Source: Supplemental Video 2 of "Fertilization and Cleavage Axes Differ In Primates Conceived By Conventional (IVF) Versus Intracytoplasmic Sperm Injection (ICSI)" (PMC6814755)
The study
The authors use time-lapse microscopy of living macaque and baboon eggs to follow fertilization up to the first cell division, comparing conventional in vitro fertilization (IVF) with injection of a single sperm (ICSI).

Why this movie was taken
It is one of the IVF examples, a rhesus monkey egg inseminated with sperm in a dish. It is unstained and imaged with Hoffman modulation contrast (20x objective), so grey relief shows shape and texture, not a molecule. Split screen: the left half follows the female pronucleus (egg DNA; pink arrow, FPn), the right half the sperm head and male pronucleus (sperm DNA; blue arrows, sperm head or MPn). The halves appear to be different focal planes of one egg. White arrows mark the first and second polar bodies (Pb). The movie begins after the second polar body has formed. For such recordings the methods give 5 µm focal steps every 5-15 min; the 11 frames carry no visible clock or scale bar, and their exact spacing is not known.

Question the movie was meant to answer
Where are the sperm-derived and egg-derived nuclear structures over time after IVF, and how are they positioned relative to each other and to the egg surface?

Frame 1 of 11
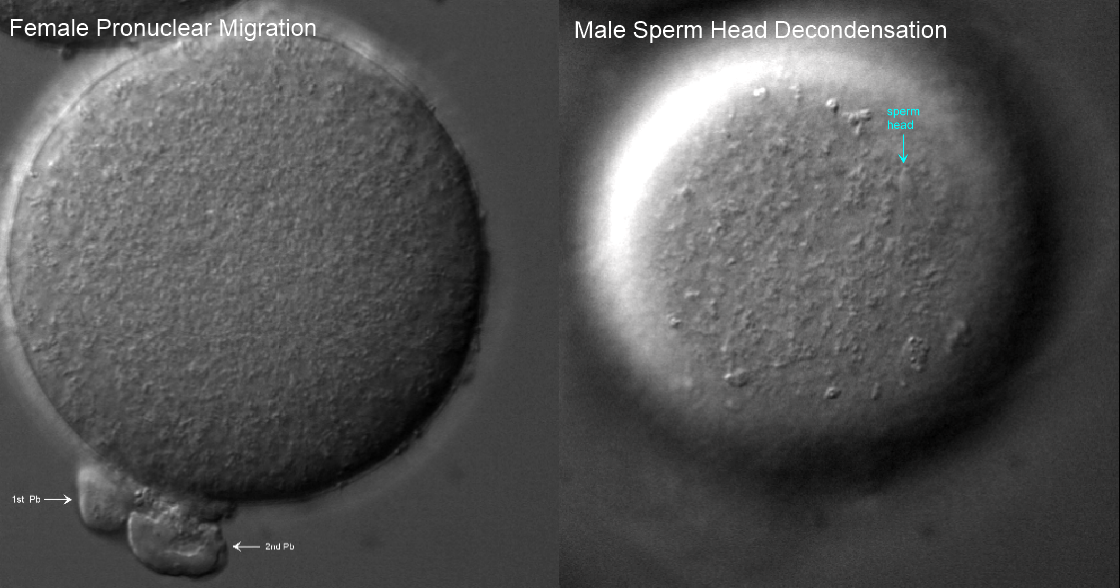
This rhesus egg has been activated by a sperm and has completed meiosis, but neither parental genome is yet visible as a pronucleus. Both polar bodies sit side by side at one pole; the second carries away one set of sister chromatids, so the haploid maternal chromosomes should lie in the cortex close by, still too condensed or too small to show. The mid-plane of the egg is evenly granular, with no smooth, organelle-free disc that would betray a nuclear envelope.

The sperm head is marked in a different focal plane, apparently near the egg surface, where coarser granules and surface relief are in focus. It is barely distinguishable, so its position rests largely on the arrow. If the two halves share an orientation, it lies well away from the polar bodies, leaving the two genomes far apart.

From other work, egg factors replace sperm protamines with histones, the chromatin swells, and an envelope forms around it. In primates the sperm also brings the centriole that organizes a microtubule aster, along which dynein is thought to carry the female pronucleus. Without stain, none of this machinery is visible; the movie can test only where each pronucleus appears and how it moves relative to its partner and the cortex.

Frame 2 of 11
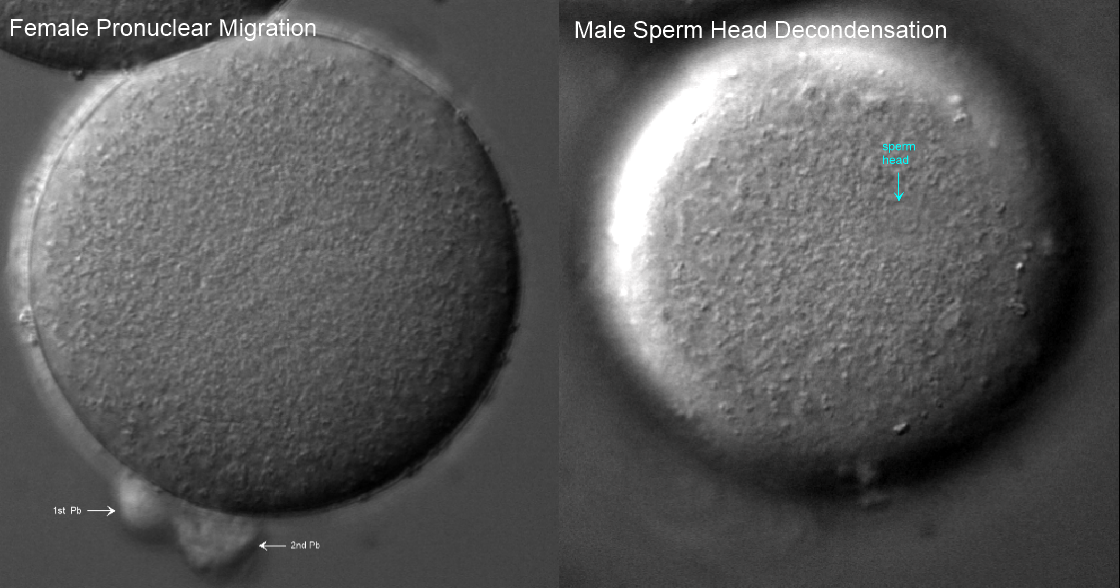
The egg is still in the gap between finishing meiosis and building pronuclei: neither genome has a complete visible envelope. The cytoplasm beneath the polar bodies stays evenly granular, with no smooth disc, so the maternal chromosomes are probably still compact or only beginning to re-form a nucleus. Both polar bodies keep their place at the same pole; they look softer because focus changed, not because they are breaking down.

At the sperm head, a small patch of cytoplasm, roughly 6% of the egg's diameter across, is now clearly smoother than the granules around it and has a partial curved edge. That is what swelling sperm chromatin pushing organelles aside would look like, so decondensation has probably begun, although without a DNA stain the patch cannot be shown to be chromatin.

The marked head also lies farther in from the egg's outline, by about 7% of the egg's diameter after allowing for whole-egg drift. The surface plane shows finer granules, as if focus had moved slightly deeper, and a slight roll of the egg could account for the shift, so I would not call it migration.

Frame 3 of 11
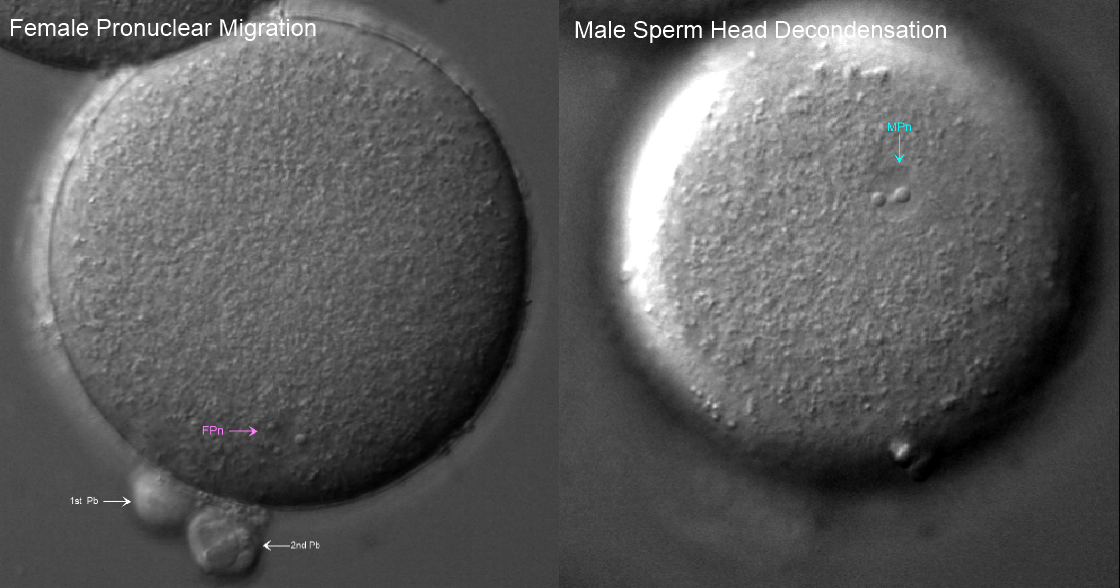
Both parental genomes are now marked as pronuclei, so the egg has probably begun enclosing each set of chromosomes in its own nuclear envelope. The male pronucleus appears within about 7% of the egg's diameter of where the sperm head was marked, a shift that roll or focus could explain; this strengthens the earlier evidence of decondensation there and suggests that it forms before any large move. Two smooth, round bodies now stand out from the granules, in a cleared patch about a tenth of the egg's diameter across. They are probably nucleolar precursor bodies, which egg material assembles inside new pronuclei. A curved rim on one side looks like an envelope, but it cannot be traced all the way round both bodies.

The female pronucleus is much harder to see: a faint smooth area with one clear small round body and perhaps two or three fainter ones, centred about 15% of the egg's diameter in from the surface on the polar-body side. That is close to where the maternal chromosomes left by meiosis should be, though it may already lie slightly inward. The pronuclei are about half an egg diameter apart in projection, and this first female position gives a starting point, not evidence of migration. The second polar body looks sharper, probably through focus.

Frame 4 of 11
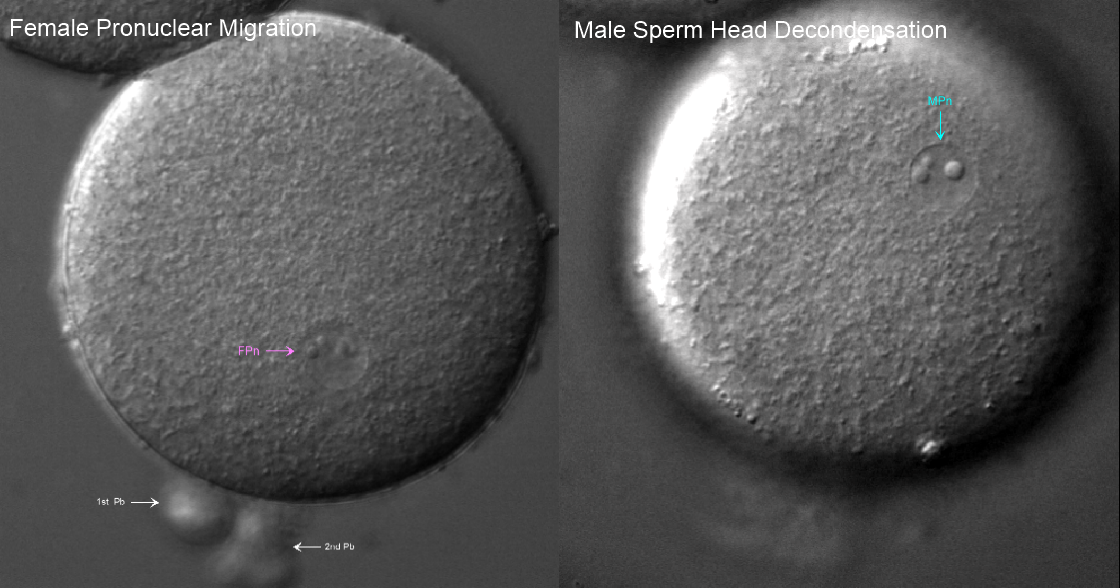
The female pronucleus has begun travelling: it has moved inward, away from the polar-body pole, by roughly one-sixth of the egg's diameter. The egg itself drifted much less and the polar bodies remain at the same pole, so rolling alone is unlikely to explain this. It has also become a broad smooth disc with small nucleolar precursor bodies, suggesting that import and membrane addition are enlarging it as it moves.

The male pronucleus now has a traceable rounded envelope enclosing its precursor bodies, which settles the earlier doubt that they belong to one nucleus. It has apparently grown from about a tenth to a seventh of the egg's diameter. It has not moved toward the female: it shifted outward by about 8% of the egg's diameter beyond whole-egg drift, perhaps partly a roll, since surface debris shifted the same general way. If both halves share an orientation, the gap has narrowed from about 0.47 to 0.36 egg diameters, through female movement.

That asymmetry fits dynein hauling the female pronucleus along microtubules of the sperm aster, though actin-driven movement off the cortex could contribute, and neither is visible. The softer polar bodies reflect focus.

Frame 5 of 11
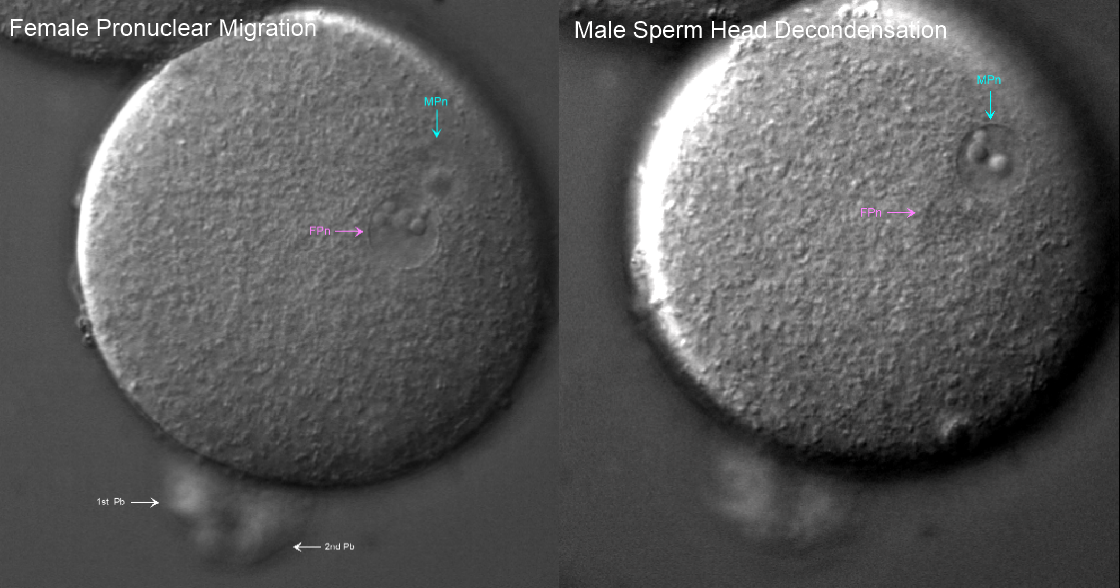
The female pronucleus has crossed much of the egg and now lies beside the male pronucleus. It covered roughly a quarter of the egg's diameter, far more than the slight whole-egg drift, on a path leading from the polar-body pole toward its partner. Each focal plane now shows both pronuclei in the same arrangement, confirming that the two halves share an orientation. One is sharp where the other is blurred, so they still differ in depth and their discs overlap slightly in projection; membrane contact is not proven.

The male pronucleus has shifted outward in projection by about 7% of the egg's diameter. It was already in a plane close to the upper surface, so it has probably slid or been rolled along the curved cortex rather than drawn nearer to it. The genomes are meeting off-centre, on the sperm's side. This directed approach strengthens the case for dynein-driven transport along the sperm aster, since simple release from the cortex would not aim the female pronucleus at its partner.

The female's nucleolar precursor bodies now sit mostly on the side facing the male. In bovine and human zygotes, chromosomes are reported to cluster at the pronuclear interface, with centrosomes implicated (PMC8563290); that may be starting here.

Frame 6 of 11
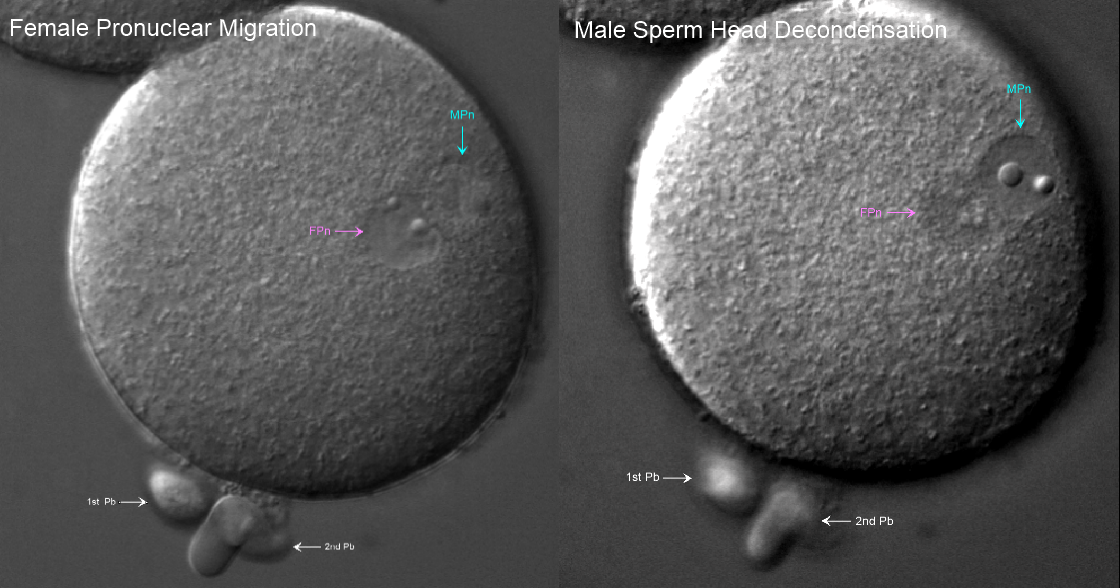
The pronuclei remain neighbours, but the pair is reorienting: the line from female to male has swung by about 30 degrees and now points within roughly 15 degrees of straight out toward the nearest cortex. The male did this by shifting outward by some 7% of the egg's diameter, so that only a thin rim of cytoplasm separates it from the egg's visible edge. The female stayed nearly still, so her long migration has ended. Their centres are slightly farther apart in projection, but the discs still overlap, as expected if a touching or nearly touching pair is tipping into the focal plane; this is no sign of separation. Cortical dynein pulling on aster microtubules could turn the pair, and a roll of the egg could contribute because the two differ in depth.

Both pronuclei also look larger, the male now spanning about a sixth of the egg's diameter, consistent with continued nuclear import.

The male's nucleolar precursor bodies, two of which were touching, now appear as two rounder, separated spheres; fusion, movement or focus could explain this. The female's are more spread out, and one male body lies toward the cortex, weakening my suggestion that they were gathering at the interface.

The polar-body cluster shows an elongated lobe beside the second polar body, probably deformation or fragmentation previously hidden by blur.

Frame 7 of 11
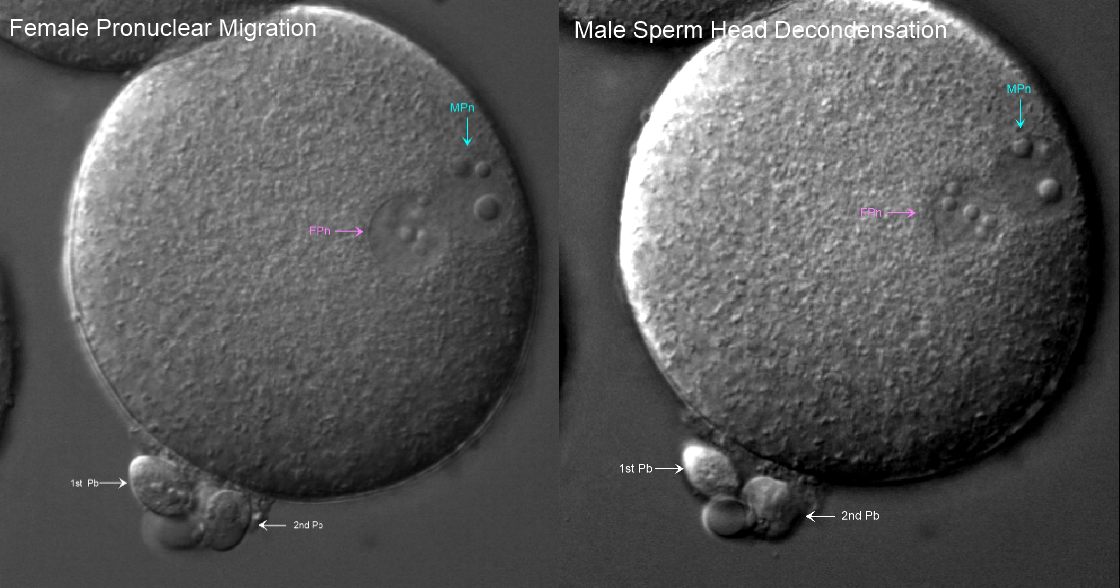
The two pronuclei stay side by side under the cortex on the sperm's side, the male outward of the female roughly along an egg radius, and neither moves toward the egg's centre. The female's broad disc has hardly moved, which confirms that her migration is over; she rests about halfway between the egg's centre and its surface. Both pronuclei are now fairly sharp in both focal planes, so their depths overlap more, and their edges look very close, though contact is still unproven.

The nucleolar precursor bodies have a new arrangement: about five in the female and three in the male, up from about three and two last frame. Bodies may have entered focus, moved or split. The male's lie mainly along his far and cortical sides, further weakening the idea of gathering at the interface.

The polar-body cluster has shifted a few degrees along the egg surface and sharpened in both planes, so the egg probably rolled, which makes last frame's outward male shift less secure as active displacement. The elongated lobe now appears as a smooth, round body between the polar bodies, suggesting a separate fragment, perhaps seen end-on.

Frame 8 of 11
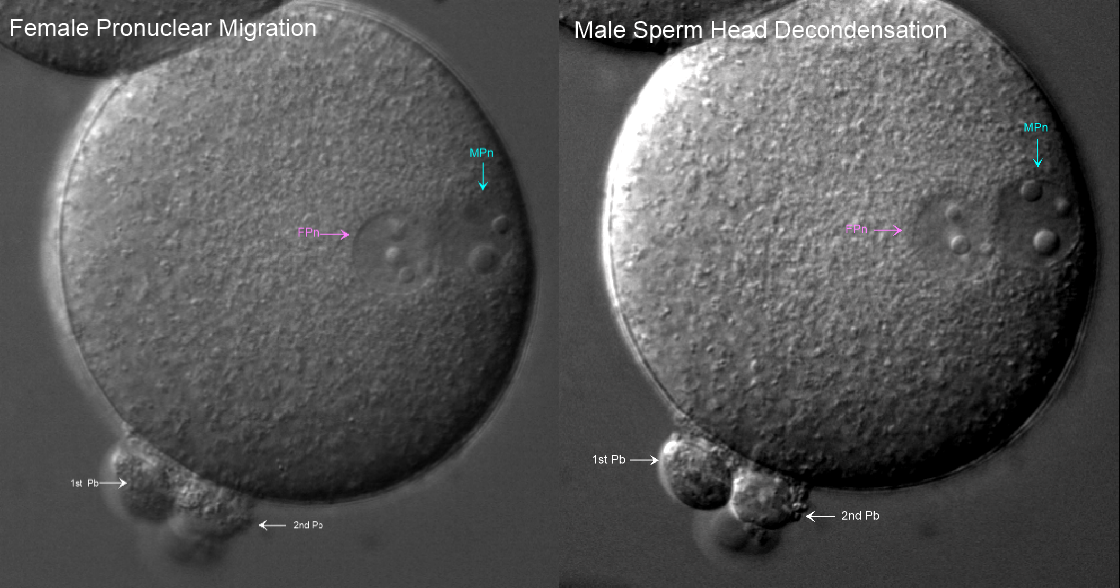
The paired pronuclei have shifted together around the egg, staying beside each other under the cortex instead of centring. The male moved along the surface by about a tenth of the egg's diameter, and the deeper female moved about half as far in the same direction, so the line joining them swung by roughly 20 degrees. The pair now lies almost exactly along an egg radius, the male directly outward of the female.

That graded motion, larger near the surface, is what a turn of the egg or its cytoplasm as a whole would give. The male's three nucleolar precursor bodies keep their arrangement but turn the same way, arguing against mixing inside the nucleus. The polar bodies barely follow, although the fragment between them has shifted and blurred, so they may be loosely tethered. Turning of the pair by aster microtubules remains possible.

The male's broad, smooth disc now almost touches both the cortex and the female's edge in one plane. Close apposition is therefore better supported, but membrane contact is still unresolved.

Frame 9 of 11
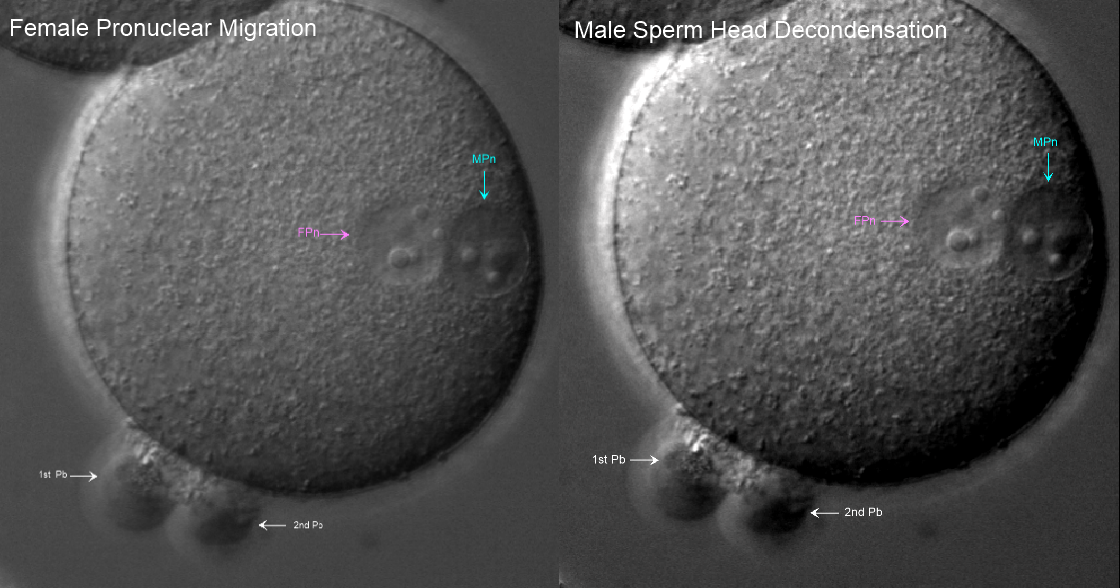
The two pronuclei form a stable, side-by-side pair that still sits under the cortex on the sperm's side. Both envelopes are now fairly sharp in the same focal plane and their facing edges nearly meet, the best evidence yet for close apposition, though not for membrane contact. After allowing for the egg's drift, the female has barely moved and the male has slipped about 3% of the egg's diameter along the surface. The line joining them turned a further 12 degrees or so, in the same sense, so last interval's swing has slowed but not stopped; the pair remains close to an egg radius. A thin rim of cytoplasm still separates the male from the cortex, with no centring.

The nucleolar precursor bodies have changed more. The male's three have left his far and cortical sides and now lie centrally, the nearest toward the female; two small female bodies lie toward the male. This partly revives the idea of gathering at the interface, but her largest body remains central, and nuclear turning or a focus shift could rearrange them too. The polar bodies are blurred, consistent with such a shift.

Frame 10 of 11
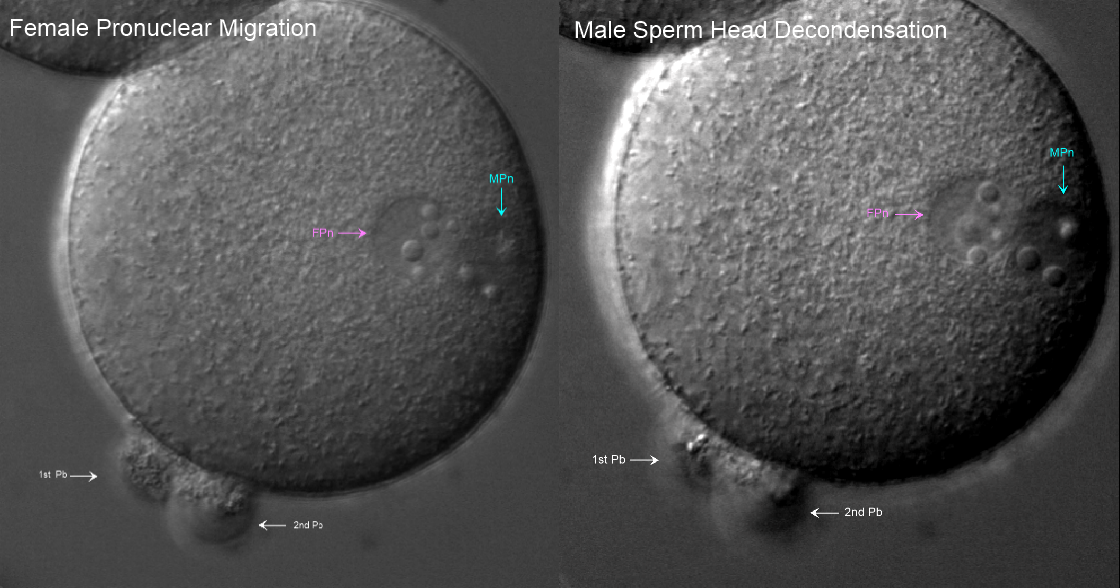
The pronuclei remain paired beneath the cortex on the sperm's side and still show no centring. Their distance from the egg surface has hardly changed: after allowing for egg drift, any outward move is only 1-2% of the egg's diameter, within what a focus change could produce. The line joining them has turned about another 10 degrees in the same sense as before, so the pair is still slowly rotating while staying roughly radial. A continuing roll fits this as well as cytoskeletal turning, especially since the polar-body cluster also looks different.

The nucleolar precursor bodies have spread out within both nuclei. The male still shows three, now wider apart, with one on his cortical side and two farther round toward the female; she shows four or five smaller, separated bodies where one large one dominated. They may have moved, split or come into focus, but the scatter again weakens the idea of gathering at the interface.

The male's crisp rim has faded. Envelope breakdown before the first mitosis is conceivable, but the egg's edge has sharpened, indicating a focus change, and in other mammalian zygotes these bodies usually disappear around breakdown. Their persistence suggests that both pronuclei are still intact.

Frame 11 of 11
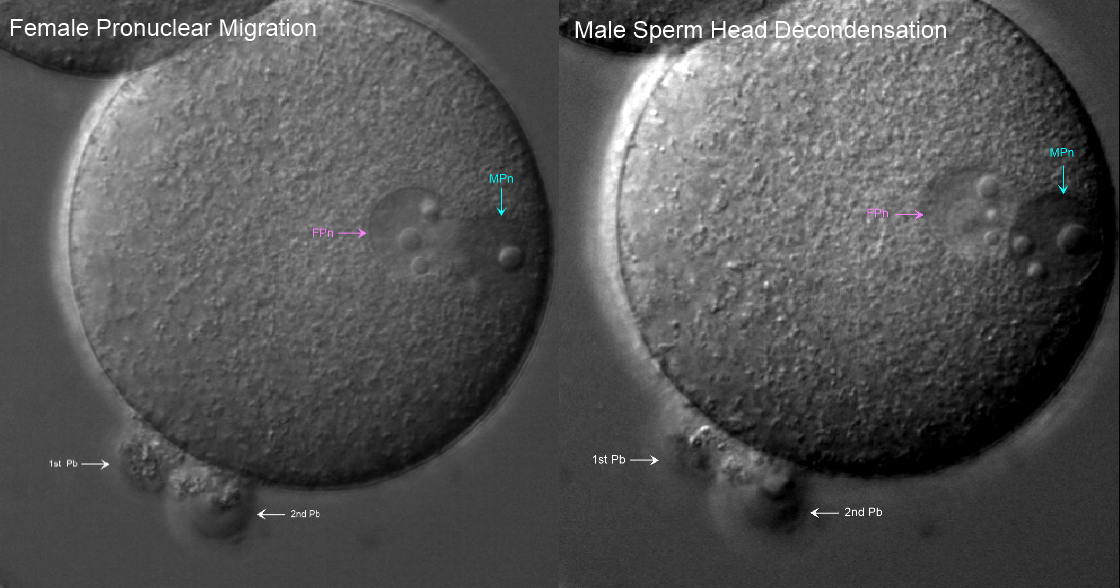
Both pronuclei are intact as the movie ends: the male's crisp envelope is back in focus, so its fading last frame was optical, not breakdown. His broad disc now spans the gap from the cortical rim to the female's edge. The facing envelopes appear to abut, among the strongest evidence here for close apposition, although contact and depth remain unresolved. They have not merged.

The line joining the pair has turned a little more, by some 8 degrees, leaving it within about 20 degrees of an egg radius. The male's three precursor bodies keep a triangular layout that has also turned, if I match them correctly: two still lie on the female's side and one, now the largest in view, is cortical, more like nuclear rotation than individual gathering. The female's clearest bodies line up nearer his side in one plane, giving partial support for polarization at the interface.

Overall, the female made the long journey from the polar-body pole. The male kept to the sperm's side beneath the cortex, although his apparent position slid along it, partly perhaps because the egg rolled. The pair remains off-centre, male outermost, through the last frame; microtubules and dynein probably drove the meeting, but are unseen. Mitosis lies beyond this movie.

